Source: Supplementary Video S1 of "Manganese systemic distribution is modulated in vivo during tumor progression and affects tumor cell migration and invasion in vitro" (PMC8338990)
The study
The authors measure manganese in tissues of tumour-bearing mice and, in culture, test what added manganese and sulfated polysaccharides such as heparin do to the migration of tumour cells, mainly Lewis lung carcinoma (LLC) cells from mouse.

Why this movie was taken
It is the control of a set of four scratch-wound time lapses (control, manganese pretreatment, heparin, or both). LLC cells were grown in a 6-well plate to about 80% confluence and kept in regular medium without added manganese. Cells were scraped off in a cross-shaped pattern with a pipette tip, debris was rinsed away, and the remaining cells were filmed in regular medium without heparin. Single panel, greyscale transmitted light, apparently phase contrast; no fluorescent marker is described. The methods give one image every 2 min for 24 h, but the file has only about 480 distinct frames, so the interval and total time shown are unsure. No clock or scale bar is visible in the frames supplied.

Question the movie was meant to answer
How do untreated LLC cells behave after a scratch, in what pattern do they move, if at all, and how fast?

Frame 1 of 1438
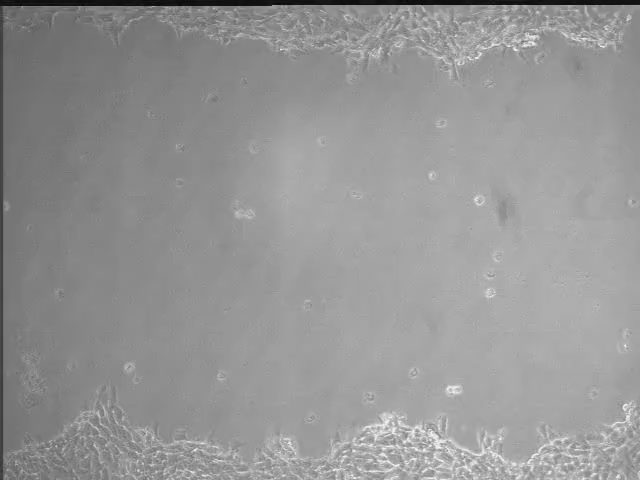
Two sheets of Lewis lung carcinoma cells now face each other across a strip cleared by the pipette tip, and the experiment asks whether and how these untreated tumour cells repopulate it. In other cultured cells, losing neighbours frees the edge from contact inhibition, and damage signals and growth factors add to the stimulus. Rac- and Arp2/3-driven actin then pushes out lamellipodia, integrins grip the substrate, and myosin II pulls the rear forward. Cells with strong cadherin junctions tend to advance as a sheet, whereas weakly coupled carcinoma cells can break away singly; division can also help fill the gap. LLC variants differ in this: a low-metastatic one grows as tightly attached cobblestones, a high-metastatic one as scattered spindles [PMC4260188]. Either behaviour is plausible here, and a single frame cannot show which.

For now the wound is wide open. Both margins are ragged, and tightly packed, often elongated cells lie behind them. Some edge cells already project into the gap as narrow spikes, which could be early protrusions or cells stretched and left behind by the scrape. The small, rounded cells scattered between the sheets are probably survivors or loosened cells that are poorly spread; some may be dying. The bright doublet near the lower margin could be a dividing cell or two rounded cells touching.

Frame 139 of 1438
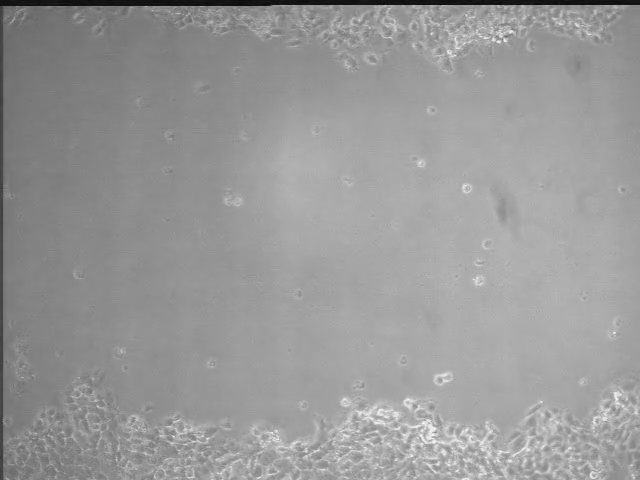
The edge cells are reorganising after the scrape, while net closure remains slight. Along both margins, the narrow spikes have mostly shortened and the packed, streaky cells now appear rounder or polygonal, with clearer individual outlines. This favours my earlier idea that many spikes were stretched cell remnants; released tension and adhesion turnover probably let actomyosin pull them in. The lower sheet has begun filling its notches, especially toward the right, where cells look flatter and more spread. On the upper margin, a few cells stand almost apart from their neighbours, consistent with loose coupling.

The whole field drifts, so only movement relative to the stationary gap cells counts. Most of those remain in place and rounded, but one lone cell has shifted sideways along the gap, either crawling or carried while loosely attached. The bright doublet stays two touching, unspread cells throughout, which argues against my suggestion of ongoing division, though newly divided daughters remain possible.

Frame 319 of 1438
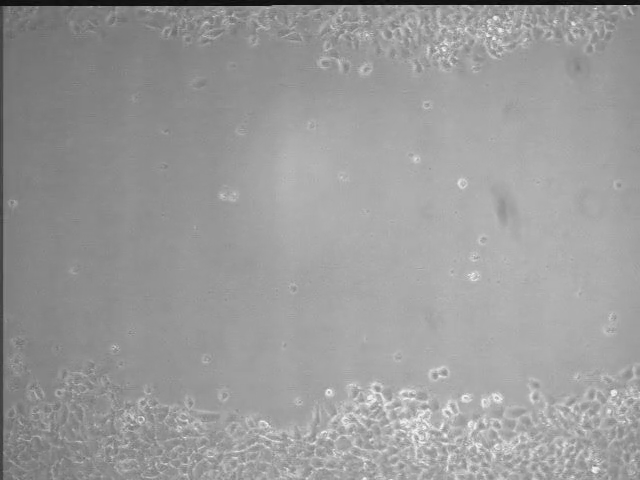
The sheets are now advancing, slowly and unevenly, as a loosely connected crowd. Measured against the stationary gap cells, the most active stretches have moved roughly one or two cell diameters, and most of the wound stays open. The clearest gain is in the notch on the right of the lower margin: large flat cells fill it steadily, probably crawling by lamellipodia too thin to resolve here, while rounded, bright cells sit at the front, partly separated. Beside this notch, a long, stretched cell shortens and shifts forward while a neighbour moves up beneath it, so the two end stacked one ahead of the other by rearrangement rather than division. The left ridge loosens and broadens with little net advance.

Across the gap, three cells stand in a row just ahead of the upper sheet, further support for weak coupling. Thin, pointed cells persist in the deepest lower notch, so not all spikes were retracting remnants. Most gap cells, including the touching pair, still fail to spread, so closure so far comes from the margins.

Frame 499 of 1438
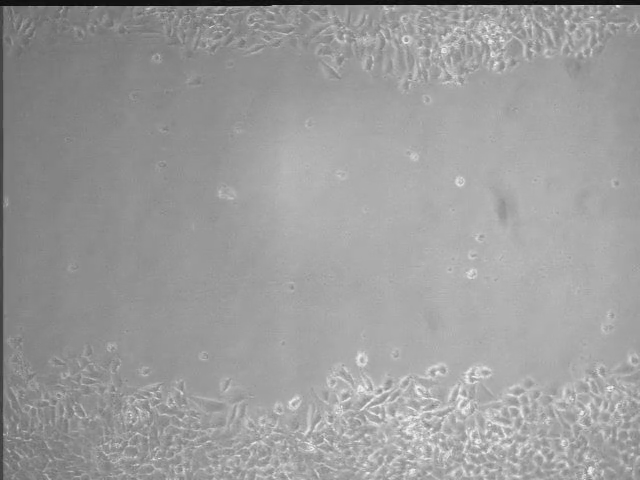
The edge cells are now polarising: many that were round or polygonal have become spindles. The upper sheet speeds up as they do, while the lower one keeps its earlier pace. Along the bulging part of the upper margin, the cells lie roughly parallel and point into the gap, as expected if Rac-driven protrusion is biased toward free space while adhesion to followers holds the rear. Relative to the stationary gap cells, this front gains one to two cell diameters, about three times its gain in the previous interval. The row of cells ahead of its flank is rejoining: the sheet has drawn level with one, while another, now a spindle, still juts out.

The lower sheet is looser. Several bright cells near its right notch move forward and cluster, while a follower just behind flattens into a broad triangle, probably a thin lamella spreading into the space they left. Farther left, a rounded cell emerges from the ridge late in the interval and ends up ahead of it. The deep notch is also filling. The touching pair stays put as the sheet closes in on it, so crawling, not general drift, carries the front. Division may contribute, but I cannot identify a clear one.

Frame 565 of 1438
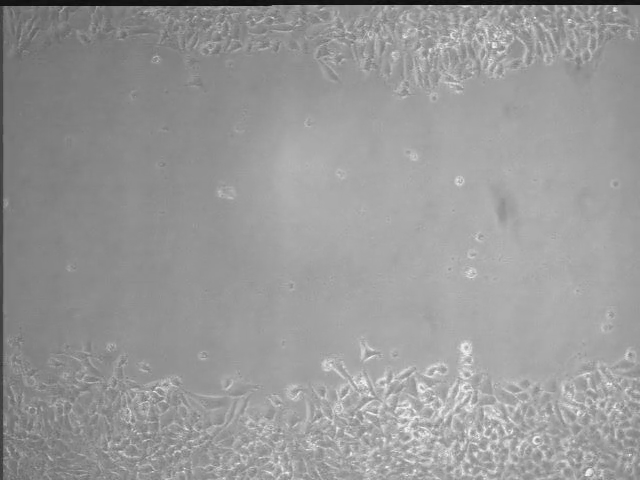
Individual cells at the loose lower front are now changing shape faster than the sheet advances. The rounded cell that ended up ahead of the ridge attaches and spreads: it becomes crescent-shaped, then three-pointed, while barely moving. Its several arms suggest Rac-driven protrusion in competing directions before one front wins. It was therefore a viable cell, probably re-adhering after detachment or rounding. Nearby, a broad-fronted edge cell narrows toward its rear into a long tail, probably because its rear adhesions release slowly; a second, small cell at its side rounds up and shifts forward beside its ruffled front.

The bright cluster farther right stays compact at first, then abruptly rearranges into a column with a round cell at its tip. That cell then holds its place, so weak adhesion or mitotic rounding fits better than steady crawling; no division is visible there. Inside the upper sheet, behind the bulge's edge, a round cell elongates into a two-ended body, probably an early division.

The parallel cells of the upper bulge gain less than a cell length and now nearly touch a small round gap cell. In the deep lower notch, flat cells stretch along a smooth concave edge, probably under actomyosin tension. The wound remains mostly open.

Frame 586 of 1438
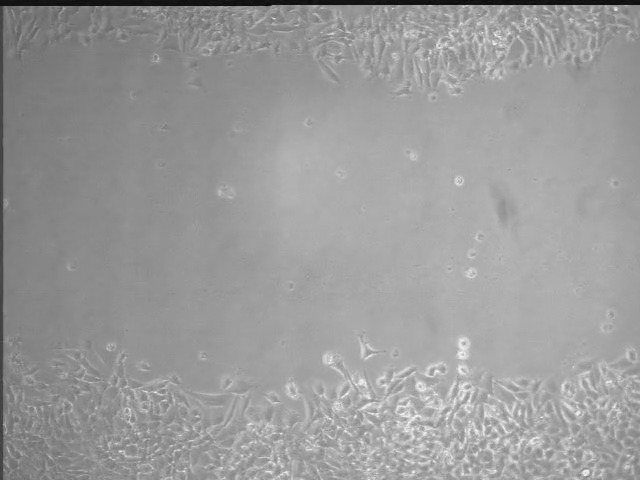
The front gains almost no ground in this short interval, but individual cells in the loose lower sheet keep remodelling their adhesions. In the column, the tip cell stays round and in place. The cell just beneath it is irregular at first, becomes briefly flattened across the column, then quickly compacts into a bright round body. The column now reads as a chain of separate beads, so its cells are weakly spread and only loosely joined. Actomyosin contraction after losing substrate grip could produce this, since partial loss of adhesion is enough to round other cultured cells [PMC10165398]; mitotic rounding would look similar, but neither cell has visibly divided.

The three-armed cell pushes its forward and sideways arms slightly farther while its body stays put, so no single front has yet won. The nearby broad-fronted cell narrows while its tail remains attached, supporting slow rear release, and the rounded cell at its side edges forward a little. The upper bulge and most gap cells are essentially unchanged, so shape changes here are outpacing migration.

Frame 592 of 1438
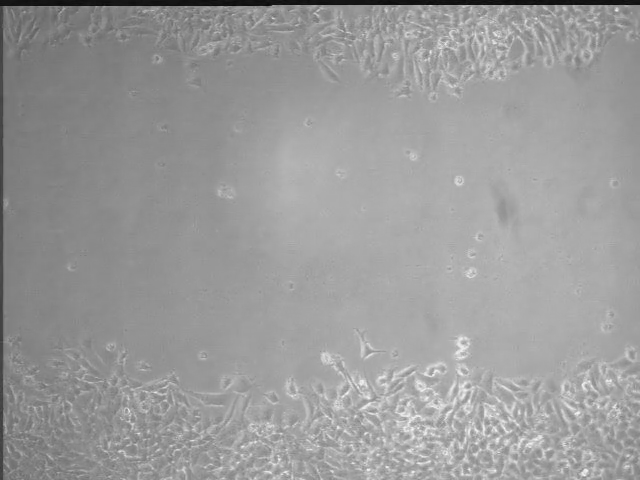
The rounded cells at the end of the column are starting to lose their compact shape, while the sheets themselves gain no measurable ground. The second cell changes first, broadening and tilting against the tip cell. The tip cell then becomes irregular, with fine projections at its sides, but neither cell moves forward. These are probably early actin-based protrusions testing the substrate as the cells re-adhere; blebs or retraction fibres could look similar at this resolution. The bead-like stage of the second cell was therefore brief, which favours a passing loss of grip or a contraction over prolonged mitotic rounding. Neither cell has visibly divided.

The three-armed cell lengthens its forward arm slightly while its body and sideways arm hold, a weak hint that protrusion is becoming biased toward free space. Beside it, the tailed cell narrows further with its tail still anchored, and the small cell at its side becomes less round. The upper bulge and gap cells look unchanged.

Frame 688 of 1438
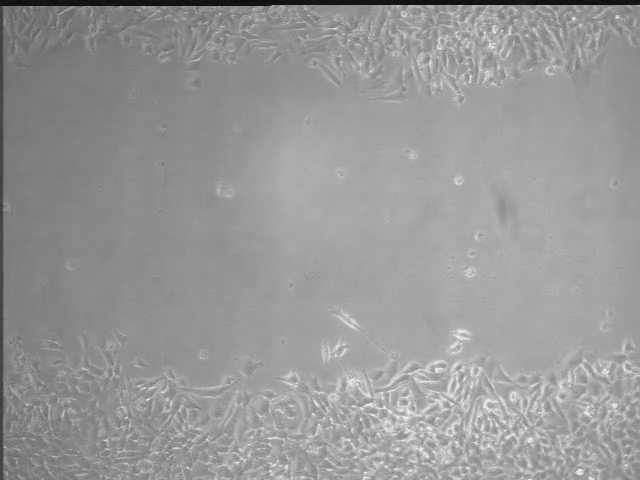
Single cells at the lower front now polarise and move, while the sheets gain at most about one cell diameter. The three-armed cell resolves its competing protrusions: its forward arm wins, its body slides into the gap as a spindle, and its sideways arm becomes a long, thinning tail still anchored near a small round body. Rac-driven protrusion probably now dominates at one end while rear adhesions release slowly, as myosin II pulls.

The neighbouring tailed cell makes the same transition less neatly. Its body pulls away from the margin into a compact, ruffled mass while the tail behind it thins to a strand, as expected if the last rear adhesions are being stretched and released. The small round cell at its side spreads into a spindle, so the two now lie side by side; both were present before, and neither has divided.

The column's two end cells re-spread sideways, edge forward and separate from the sheet, supporting re-adhesion. The left part of the upper sheet advances and reaches a rounded gap cell, while the bulge mostly rearranges, one edge cell stretching along the margin.

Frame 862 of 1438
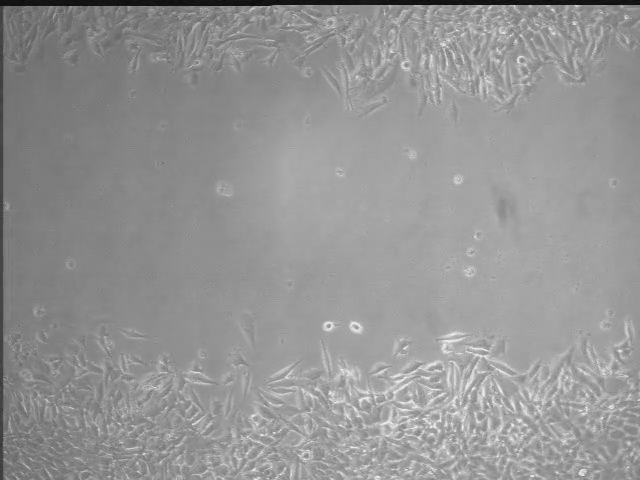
Both sheets now slow, and cells leave them as polarised individuals, while the boldest leader loses its drive. In the deep lower notch, a long cell spanning the smooth concave edge lets go at one end and recoils, and the edge breaks up into spindles; this supports tension along it. One thin, spread cell moves well ahead, probably by independent, Rac-driven crawling. The upper bulge gains about one cell diameter, with one pointed cell just ahead. Near the column, the sheet catches up with its outlying cells.

The leading spindle frees its long tail early, yet makes no net gain. The formerly tailed cell behind it, now detached and compact, crawls up, touches it and lies alongside, while that cell's own neighbour stays behind as a spindle. The leader and the newcomer then rearrange end to end and, late and quickly, both round into bright bodies a short distance apart. Their separation fits contact inhibition of locomotion, but such complete and simultaneous rounding suggests mitosis or lost adhesion; neither is visibly dividing. Isolation therefore need not mean sustained migration.

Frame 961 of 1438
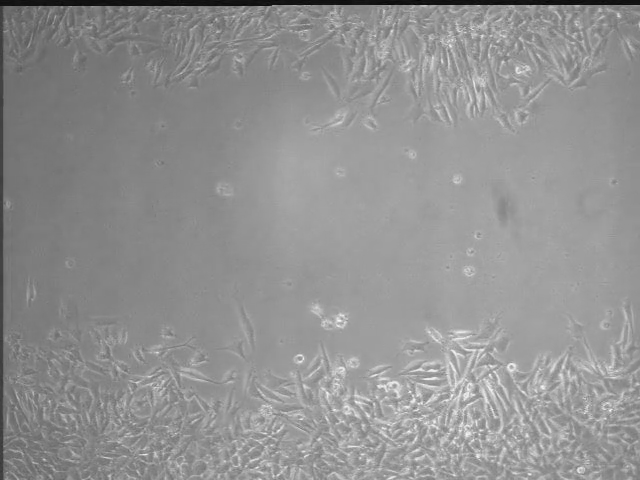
Division now visibly joins crawling in repopulating the wound. The two bright bodies ahead of the lower front stay round at first, then elongate, become two-lobed almost together, and end as a compact, irregular group. Their rounding was therefore mitotic: cortical actomyosin and adhesion loss round the cell, and a contractile ring then pinches it. One pair of lobes has already come apart, and its daughters are only beginning to roughen and spread.

In the upper bulge, a round cell elongates and becomes a doublet, probably another division. Several cells near the lower margin also round up, so the edge may be proliferating while it migrates, although their divisions are unresolved.

The upper bulge also picks up speed: its parallel spindles gain more than half a spindle length, at least twice their previous pace, and its left flank fans out into loose cells. At the far left, a round cell that recently came away from the lower margin stretches into a spindle and crawls inward. It is an outlier re-adhering, not one of the inert cells scattered by the scrape. The deep-notch leader hardly advances.

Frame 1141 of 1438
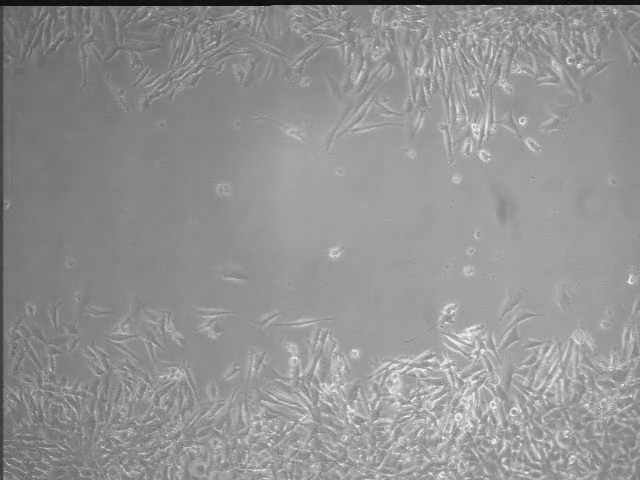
The isolated divisions have now seeded motile cells into the wound. The compact group ahead of the lower front separates quickly into four bodies, confirming two mitoses, and the daughters then behave differently. One spreads into a very long spindle, abruptly shortens to a bright body, moves aside and re-spreads. A second stays compact yet moves about two cell lengths deeper into the gap, a third slowly becomes a spindle parallel to the wound, and the fourth returns to the margin. Contact inhibition of locomotion may help disperse them.

The lower margin keeps shedding loosely joined cells. A bright cell and a trailing spindle leave the right ridge, keeping a long tail behind them. The deep-notch leader moves farther ahead and then turns parallel to the wound, so polarity does not always point across it. Just behind the margin, a long-rounded cell becomes a doublet, another clear division.

The upper bulge gains slightly more than a spindle length, its largest gain so far. Spindles at and beside its tip shorten into bright, rounded cells: one re-spreads without dividing, another stays round, and none clearly cleaves. To its left, a branched cell detaches and extends sideways. Most small gap cells stay inert, and the wound remains open.

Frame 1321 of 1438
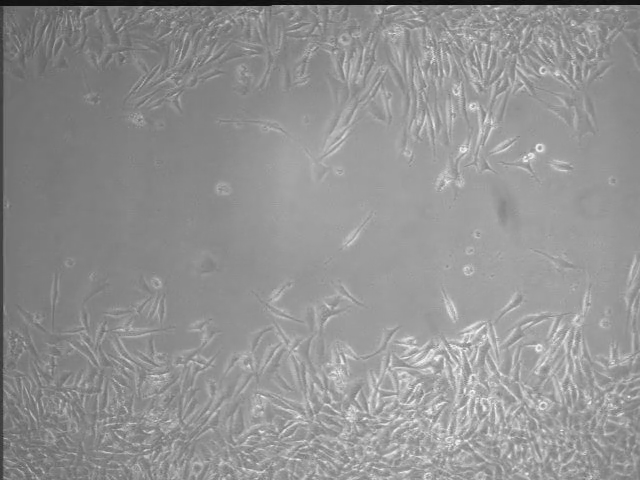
The lower margin now advances mainly as a loose fringe of single spindles, and cells that led as compact bodies settle into spread, adherent shapes. The compact daughter cell stretches into a two-ended spindle and creeps only about one cell length farther, so it spreads without gaining speed; stronger adhesion is a likely reason.

The bright cell on the right ridge separates from its trailing partner: it elongates almost in place, while the partner turns and crawls sideways along the margin. Contact inhibition of locomotion could drive them apart. Nearby, a thin, stretched cell shortens into a bright body, then tapers again; a tail releasing and re-spreading fits this better than division. The isolated leader from the deep notch flattens into a thin, broad cell and loses its polarity.

The upper bulge gains less than a cell length. One front spindle pulls in its rear, drops forward as a bright body and comes to lie against a round gap cell. Just beside the bulge, the cell that rounded earlier stays round for most of this interval and then pinches in two, a mitosis much longer than that of the pair ahead of the lower front. The resulting small, bright bodies settle on a neighbour without spreading, so they may be unhealthy. Most other gap cells stay inert, and the wound remains open.

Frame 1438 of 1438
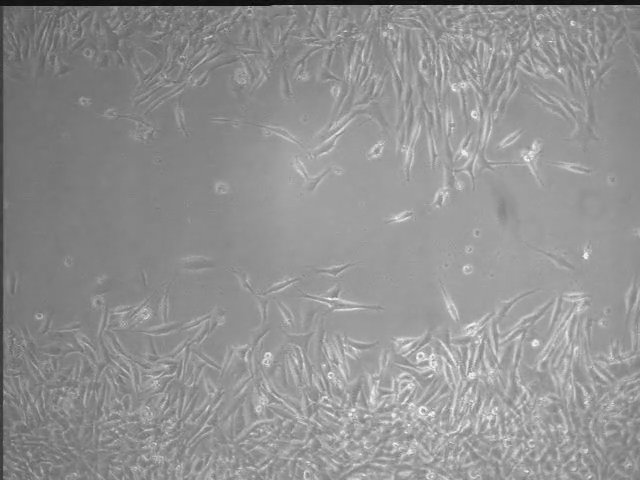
The wound ends open but with more than half its width gone, mainly because both sheets have moved in; outlying cells and divisions add to this. The daughter cell in mid-gap crawls more than one cell length toward the upper bulge while shortening into a compact body, then nearly stalls as it stretches along a new axis. This again links compactness with movement: strong spreading probably holds these cells back.

Ahead of the lower margin, neighbouring spindles shorten almost together, and two of them become compact bodies that later taper again. They were separate cells beforehand, so this is detachment and re-spreading, not division; one losing its grip may have released tension on the others, though that is a guess. Just behind the margin, two rounded cells become doublets, good evidence of mitosis. Several outliers lie parallel to the wound, including the broad left cell, which repolarises sideways, so free space guides them only weakly.

The upper bulge gains less than a cell length, one edge cell linking to a branched outlier by a long process. Overall, these untreated LLC cells advance unevenly as parallel spindles and scattered individuals; their speed cannot be calibrated here.

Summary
Lewis lung carcinoma cells repopulate the scratch mainly by crawling from both margins, with divisions adding cells. Rac-driven protrusion, integrin grip and myosin pulling are the likely machinery, though unlabelled images show only shape and movement. Times are frame numbers because the interval is unsure.

From 1 to 139 the edges reorganise, many spikes shorten and the gap loses only about 3% of its width. By 499 edge cells have become spindles and the gap has narrowed by roughly a sixth. From 499 to 688 single lower-front cells round, re-spread and polarise. Closure slows between 688 and 862, then quickens as the upper bulge advances as a stream of roughly parallel spindles. Two cells ahead of the lower front round up by 862, cleave almost together between 907 and 916, and give four cells that disperse by 1141. The lower margin meanwhile releases a fringe of single cells. By 1438 about 40–45% of the original width remains on average, roughly half at the far left and about 30% beside the bulge. Both margins contribute about equally.

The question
Untreated cells do migrate. They move as loosely joined streams plus scattered individuals, not as a tight, even sheet. The upper bulge points into the gap (499, 961, 1438), whereas several lower outliers lie parallel to the wound, so free space guides single cells weakly. Many bright, rounded cells re-spread without dividing, so rounding alone is not mitosis.

The movie answers the pattern clearly and the speed only partly. Relative to stationary gap cells, the upper bulge advances roughly four or five spindle lengths between 1 and 1438. The gap closes by about 3–5% of its original width per 100 frame numbers up to 688, about 3% in the lull, and about 5% or more afterwards. The clearest mitoses take about 19 recorded images from rounding to cleavage, which would be about 40 min at 2 min per image or about an hour if the file spans 24 h; both are plausible, so the time base stays open. There is also no scale, and crawling is not separated from proliferation. One control field cannot show what manganese or heparin does.

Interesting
1. Packed polygonal cells become aligned spindles, well behind the edge as well as at it (499 to 961). This could mean a mesenchymal-like shift or crowding-driven alignment; one LLC variant changes from cobblestone to fibroblastic shape, with less E-cadherin and more vimentin, in acidic medium [PMC4260188]. The paper's treated fields also develop spindles, so the change is not particular to this control. Its cause here is a guess. Compare wounded and unwounded cultures for E-cadherin, vimentin, medium pH and alignment, with myosin inhibition.

2. Two neighbours ahead of the front divide almost together (907–916), whereas a rounded cell beside the upper bulge waits from about 1054 to 1240 before cleaving, roughly three times as long. Low crowding may permit division, and the first two may share a cycle phase, though they were already separate cells by 499. The mitoses are likely; synchrony from one pair could be chance, and the slow one may be damaged. A FUCCI cell-cycle reporter, a nuclear label and lineage tracking would test this, and blocking division would measure its share of closure.

3. One daughter moves about two to three times faster when compact (985–1141, 1339–1393) than when stretched (1141–1321). Weaker adhesion might allow faster crawling; in CHO cells speed peaks at intermediate ligand density [PMC3585413]. Confidence is low, with one cell followed. Track many cells while varying fibronectin density, imaging paxillin and actin.

